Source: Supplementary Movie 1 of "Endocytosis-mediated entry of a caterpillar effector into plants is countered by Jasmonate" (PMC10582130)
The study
The authors work with HARP1, a protein from the oral secretions of the cotton bollworm (Helicoverpa armigera). They apply purified, fluorescently tagged HARP1 to wounded plant leaves and use live imaging to ask whether and how it gets into plant cells, and how the plant's defences bear on this.

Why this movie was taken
It is part of the basic description of the tagged protein in leaf tissue. Wounded Arabidopsis leaves (Col-0 background) were incubated with V-HARP1, which is HARP1 with the yellow fluorescent protein Venus at its N-terminus (in the methods, 1 mg/ml for 2-4 h, then washed). Green is V-HARP1; the grey image is probably transmitted light, though this is not stated. It is a single-panel confocal time series at one fixed focal layer. Coloured lines are tracks the authors added for selected signals; the meaning of each colour is not given. The printed clock runs from 0 s to 1 min 4 s over 60 frames, about 1.1 s apart. Scale bar 20 µm.

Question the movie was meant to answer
How is the V-HARP1 signal distributed in the leaf tissue, and what does it do over time?

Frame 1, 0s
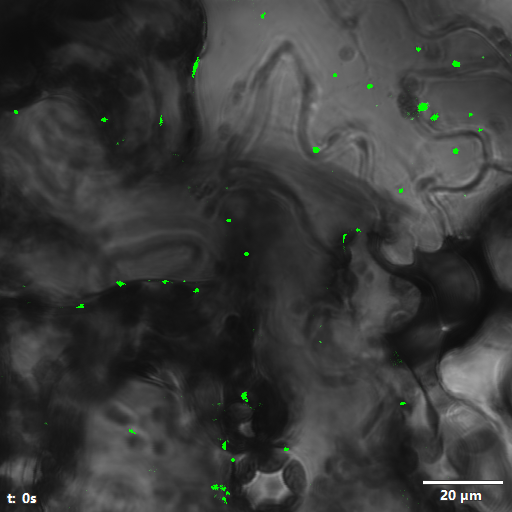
The tissue is a wounded Arabidopsis leaf, where interlocking pavement cells with lobed walls lie in focus on one side and less sharply resolved cells and dark spaces fill the rest. Each living leaf cell has a wall, a plasma membrane and usually a thin layer of cytoplasm pressed against a large vacuole, with actin and myosin carrying organelles through that layer. Wounding normally triggers jasmonate signalling, which destroys the JAZ repressors and releases defence genes. Earlier work showed that HARP1 binds JAZ proteins and stabilises them, so the caterpillar protein must get past the wall and membrane to act. The movie follows where V-HARP1 sits and whether it moves.

After hours of incubation and washing, V-HARP1 remains in the tissue as scattered spots, mostly about 1–2 µm across, plus a few larger clusters and streaks. Several line up along cell borders, while others fall within pavement-cell outlines. No even cytoplasmic or nuclear signal is visible, though a display threshold could hide dim protein. The spots could be vesicles, endosomes or protein aggregates on walls or surfaces; one still optical layer cannot decide. Directed travel would favour a cytoplasmic compartment, whereas fixed spots would fit attached protein.

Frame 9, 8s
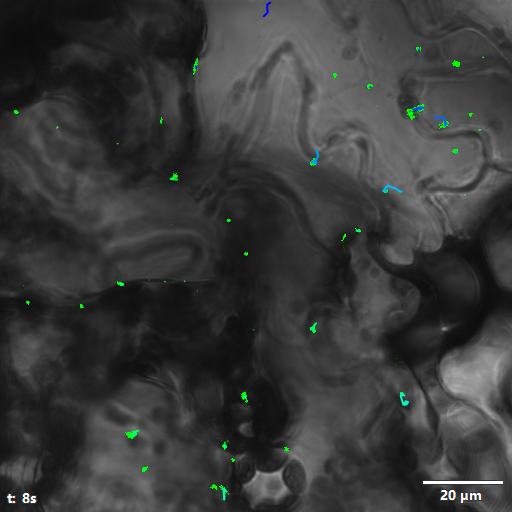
Some V-HARP1 spots are now travelling while others stay put, so the protein sits in at least two physical states. In the pavement cells, a spot at a lobe tip shifts about 3 µm, mostly in the first 3–4 s, then slows. Another runs roughly straight for about 3 µm before turning sharply. Two neighbouring clusters move apart in different directions, while spots a few micrometres away and the walls hold still, which rules out drift of the whole leaf.

These bursts, averaging about 0.4–0.6 µm/s with pauses and turns, fit vesicles or endosomes carried on actin by myosin, or swept along in streaming cytoplasm. That would place some HARP1 inside cells, but no membrane or actin marker confirms it, and particles this small could also wander by diffusion in fluid. The fixed spots are probably wall-bound or tethered. Other spots appear or vanish, including one moving spot that is lost near the field edge, probably because they cross the focal layer.

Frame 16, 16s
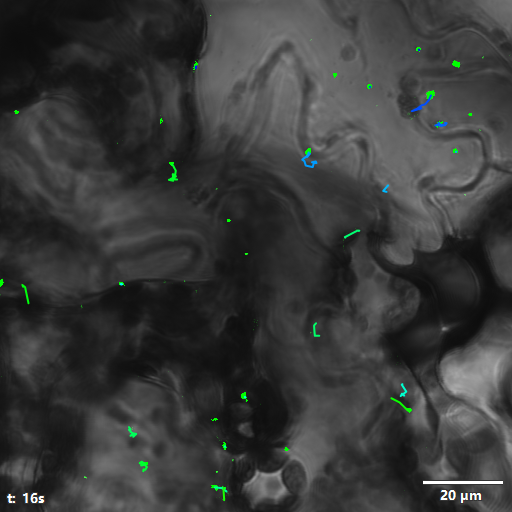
V-HARP1 movement now separates into directed travel and local wandering, which makes active transport more likely than diffusion for some spots. In a pavement cell, the cluster beside a dark granular body moves away from it as a unit, about 5 µm along a nearly straight path, then almost stops. The granular body also changes outline, so the surrounding cytoplasm is probably moving. A particle this large would rarely diffuse so far in one direction within 8 s, which fits myosin-driven carriage or streaming. Its neighbour only shuffles back and forth within about 3 µm, as if tethered, while the spot near the lobe tip doubles back.

Deeper in the tissue, a newly appearing spot covers about 5–6 µm in roughly 3 s, fast at first, a speed plausible for plant myosins. Several pavement-cell spots stay fixed and keep most of their size, probably bound, whereas spots along a border in the dimmer tissue shrink in place, probably through bleaching or a slip below the display threshold. Two tracks link places where separate spots had been visible together by 6–8 s, so those jumps may not be real transport.

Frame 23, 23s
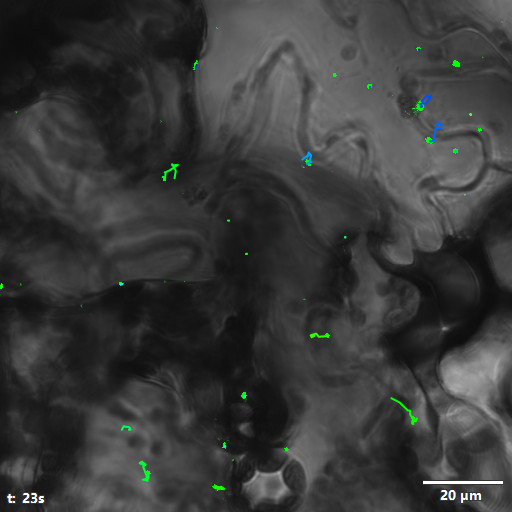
V-HARP1 clusters now switch between pausing and running. In the pavement cell, the cluster that had left the granular body holds still for about 2 s, then reverses and comes back about 4 µm in steps, looking looser and more broken up as it nears the body. This reversal weakens the case for steady one-way carriage. It fits shifting cytoplasmic streams or motor-driven runs in both directions, or a particle moving on a tether.

Its neighbour, which I called tethered, breaks away. It drifts about 2 µm toward the wall, jumps another 3–4 µm in about 1 s, then stops, apparently on the wall's other side. Such a speed is near the mean of the fastest myosin-driven compartment in Nicotiana benthamiana, about 3 µm/s, where Golgi, mitochondria and carrier vesicles average 0.6–1.5 µm/s (PMC4591342). A vesicle this size could not pass through plasmodesmata, though. The spot may instead pass above or below the wall, lie outside the cells, or be a different particle.

The lobe-tip spot stays within a few micrometres, and several spots nearby remain fixed, so mobility is still particle-specific.

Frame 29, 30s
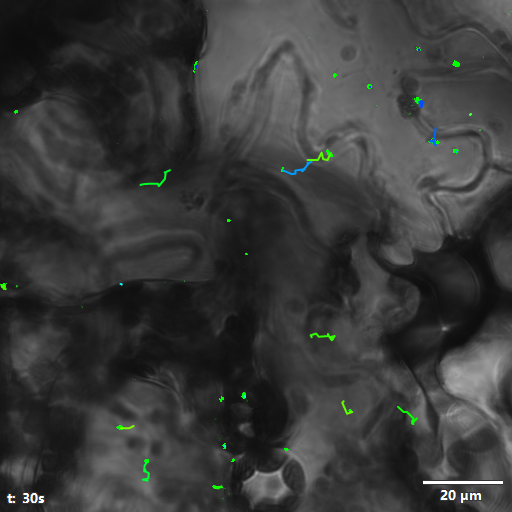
V-HARP1 at the lobe tip now separates into two particles that travel in opposite directions. The signal that had wandered within a few micrometres resolves into two spots by 25 s. By 30 s each has moved about 6 µm, leaving them roughly 12 µm apart. One covers nearly 3 µm within about 1 s before zigzagging, while the other advances in steps with short pauses. One uniform flow could not carry both. Separate actin tracks, opposing cytoplasmic streams or motion in different cells would fit better. A cluster may have split, but two overlapping particles or one entering focus could look the same.

In the dimmer tissue, another spot runs about 6 µm, mostly in the first 5 s, then slows. The cluster by the granular body shifts only 1–2 µm and stays close to it, while its former neighbour remains near the wall. Many other spots stay fixed, so mobility probably depends on local attachment or compartment. These movements strengthen the case for transport without proving that the protein is intracellular.

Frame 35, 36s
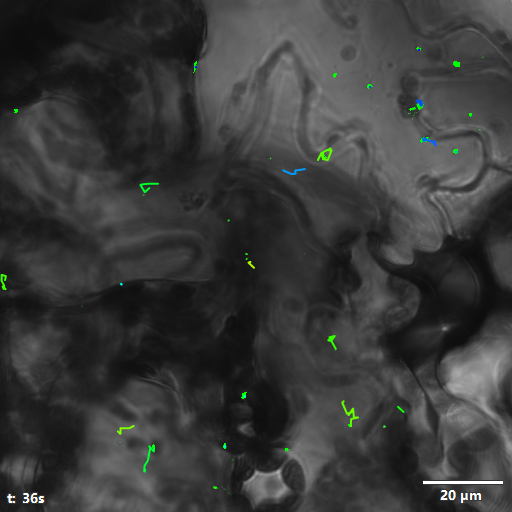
V-HARP1 particles mostly stop running and wander locally over these 6 s, so the directed travel seen earlier comes in short bouts. Of the two that left the lobe tip, one is no longer visible after 30 s, probably out of focus, while the other loops within about 3 µm. In the dimmer tissue, one spot zigzags in 2–3 µm steps for a net gain of only 3–4 µm, and another sits still for several seconds before stepping about 2 µm aside. Stop-and-go movement fits organelles that repeatedly engage and release actin, but confined looping also fits diffusion in a small space or on a tether.

A newly visible spot approaches a fixed one, halving a gap of about 3.7 µm in roughly 1 s, then creeps to within 1–2 µm without visibly merging. The cluster by the granular body spreads into fragments over it, perhaps a loose aggregate or several vesicles separating. Its former neighbour shifts about 2–3 µm but stays near the wall. Many other spots remain fixed.

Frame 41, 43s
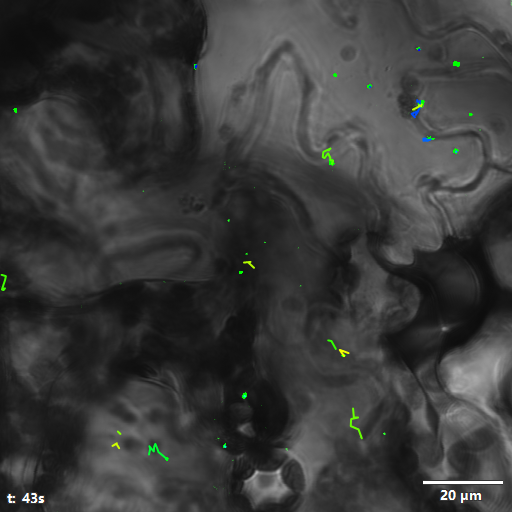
V-HARP1 particles resume short runs, and in one patch of the dimmer tissue several shift together, which points to a local flow. Two bright spots appear about 7 µm apart and hold position for 2–3 s. Within the last 1–2 s both dim and move about 3–4 µm in the same general direction. An unlabelled granular body nearby creeps the same way, while fixed spots 10 µm or so from it stay put, so the leaf has not slid. Moving cytoplasm or fluid would carry neighbours like this; the dimming probably means they are leaving focus.

The particle that had halted beside a fixed spot edges away and flickers, and in the same last second a spot appears about 3 µm further on, leaving the fixed spot about 5 µm away. If it is the same particle, the earlier encounter was a pass or brief tether rather than fusion.

Deeper in the tissue, one particle advances 4–5 µm in steps, and another wanders, then covers 3–4 µm in the final 2–3 s. The lobe-tip particle leaves its loop, drifts about 2 µm and slows, so it was not permanently confined. The fragments over the pavement-cell granular body give way to a compact signal at its edge. Many pavement-cell spots remain fixed.

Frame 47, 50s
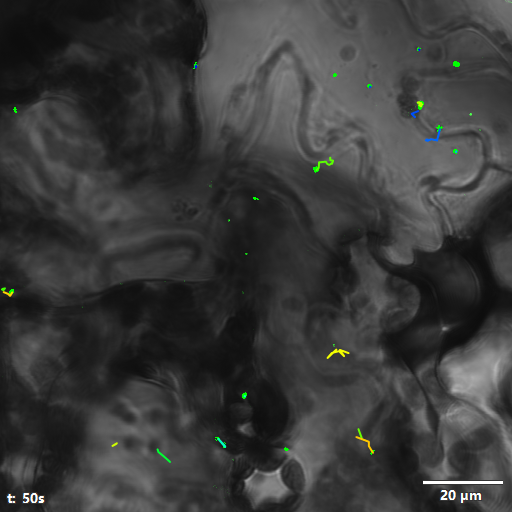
V-HARP1 particles alternate between pauses and short bursts, some on their own schedule and some carried together. The lobe-tip particle turns over in place for 3–4 s, then moves 3–4 µm in two quick steps and slows. Deeper in the tissue, another lingers for about 2 s before advancing roughly 6 µm in uneven steps over 4 s. Separate starts fit vesicles intermittently engaging actin–myosin or local streams. In the dimmer patch, however, the pair of bright spots keeps drifting the same way, by about 3 and 7 µm, and the unlabelled granular body moves about 2 µm with them, so a local flow probably acts there.

At the wall beside the pavement-cell granular body, the former neighbour rests until about 48 s. A dark, elongated body about 3 µm long then lies across the wall with only faint V-HARP1, and by 50 s the signal is bright again 3 µm away, at the wall's other side. V-HARP1 probably rides on this body, which may have turned as well as moved. Lying across the wall, it must be above or below it rather than passing through. The cluster on the granular body stays compact, and many other spots remain fixed.

Two spots near the bottom of the dim tissue coexist about 2–3 µm apart before a track joins them, so that displacement is not convincing transport. Several particles lower in the tissue have disappeared, leaving only shrinking tracks, probably because they left the focal layer.

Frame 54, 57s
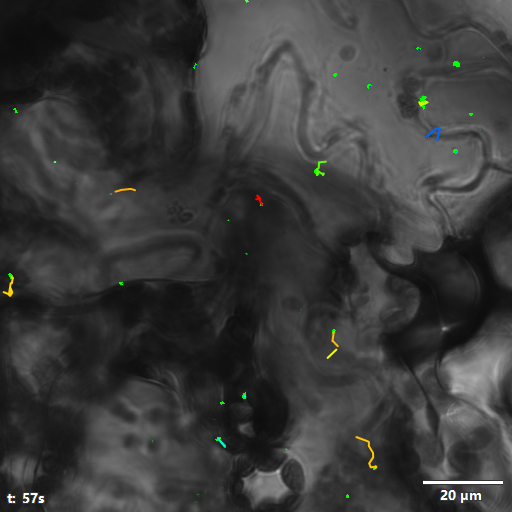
V-HARP1 particles still move independently in much of the tissue, and another short run starts while earlier movers stall. In the dim tissue, a newly visible spot covers about 5 µm along a nearly straight path between 52 and 56 s, pausing midway before it fades. That course fits myosin-driven carriage or streaming. Deeper down, one particle advances about 4 µm by 54 s, then stops, while a third moves a similar distance in small steps. The lobe-tip particle only wanders by 2–3 µm, and the cluster by the granular body stays put.

At the wall, the dark body slides along the border, still lying across it. The V-HARP1 signal fades at one end and reappears by 54 s about 3 µm away at the other, then is nearly lost. The apparent crossings therefore look like one elongated, tilting object above or below the wall, though several particles taken for one remain possible.

Elsewhere, a spot on a cell border brightens and another flickers without shifting, so some appearances and losses probably reflect focus or the display threshold, not arrival or departure. Most pavement-cell spots remain fixed.

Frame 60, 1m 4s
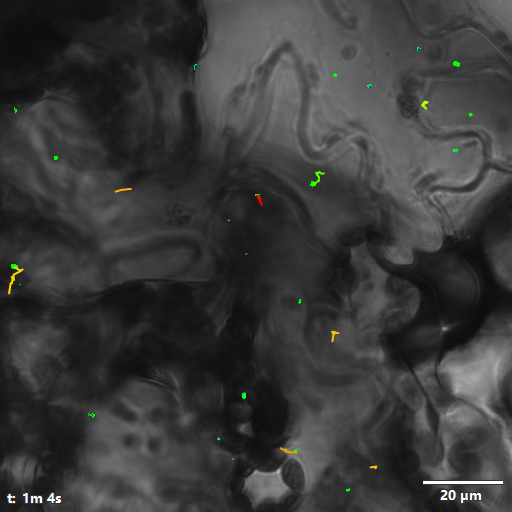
V-HARP1 ends the movie as it began, divided between bound spots and moving particles, but with much less signal visible. The lobe-tip particle starts again and travels about 3 µm. At the far edge of the dim tissue, another goes 3–4 µm one way and then swings back about 2 µm. A spot beside the small bright opening appears at 59 s and moves steadily about 2 µm. Its track is nearer 4 µm, but the first step may join two spots visible together. Reversals and short runs still fit intermittent actin–myosin transport or local streaming.

The compact cluster by the granular body is lost from view in the last 2–3 s, so it has dispersed or left the focal layer; the faint specks left on the body were there before. Its former neighbour seems to flicker back at the wall near 1 min, making loss of focus likely there.

Most pavement-cell spots have not moved, probably because they are wall-bound or tethered. Spots that stay in place have nevertheless shrunk since 0 s to about two-fifths of their combined area, more in the dim tissue than in the pavement cells, as expected if bleaching pushes weaker signal below the threshold. The movie supports a mobile V-HARP1 pool consistent with vesicle traffic, but without membrane markers or inhibitors it shows neither uptake nor JAZ binding.

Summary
Plant cells move organelles through their cytoplasm along actin. For HARP1 to reach the JAZ repressors it stabilises (PMC7096218), it must first pass the wall and membrane. At 0 s, V-HARP1 sits in this wounded leaf as discrete spots and clusters along cell borders and within pavement-cell outlines, with no even cytoplasmic or nuclear signal visible. By 8 s two behaviours are clear: many spots stay fixed, while others move.

The cluster beside a granular body leaves it by 16 s, returns by 23 s and spreads over it by 36 s. It is compact at the edge from 43 s and lost from view in the last 2–3 s. The lobe-tip signal resolves into two particles that diverge between 25 and 30 s. Later movers alternate pauses with runs of roughly 3–6 µm, some steps reaching about 3 µm/s. Such runs fit intermittent myosin transport or streaming; wandering and loops also fit tethering or diffusion. From about 42 s, neighbouring spots in one patch of dimmer tissue drift the same way, which fits a local flow. Disappearances probably often reflect focus or threshold.

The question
The movie answers the descriptive question partly. V-HARP1 is punctate and unevenly spread, with a fixed population (compare the pavement-cell spots at 0 s and 1 min 4 s) and a mobile one with stop-and-go, reversible movement (16, 36 and 50 s). The fixed spots and cell walls hold still and many movers take different directions, so the leaf is not drifting.

The compartment remains unresolved here. In a companion movie of V-HARP1-treated wounded leaf, a moving V-HARP1 spot travels together with the membrane dye FM4-64, which makes endosomes a good candidate for some movers. That movie also shows a weak diffuse V-HARP1 band along cell borders, which this display would hide. Here the spots could still include wall-bound protein, aggregates, or particles in fluid above or between cells. One focal layer, about 1 s sampling and some doubtful track links limit the paths. No frame shows uptake across a membrane, and without a membrane marker or a Venus-only control, entry and HARP1 specificity remain untested here.

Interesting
First, an unlabelled granular body in the dimmer tissue travels about 8 µm between 0 s and 1 min 4 s, and two V-HARP1 spots near it drift the same way between about 42 and 50 s. One moving cytoplasm or fluid could carry all three; the body's identity is unknown. Actin and organelle markers, with latrunculin B, would test whether they share a transport system.

Second, at a pavement-cell wall V-HARP1 appears to cross the border repeatedly. From about 45 s, a dark body roughly 3 µm long lies across the wall there, with V-HARP1 at one end or the other (50 and 54 s). It could be an organelle cluster in the cytoplasm above or below the wall, or debris carrying adsorbed protein. I cannot choose between them; a plasma-membrane marker, a viability dye and fast z-stacks would.

Third, spots that stay in place shrink to about two-fifths of their combined area over the movie, more in the dimmer tissue than in the pavement cells. Protein could detach or be internalised, but bleaching, focus or threshold are likelier. Raw intensities, z-stacks and photobleaching recovery would separate these.

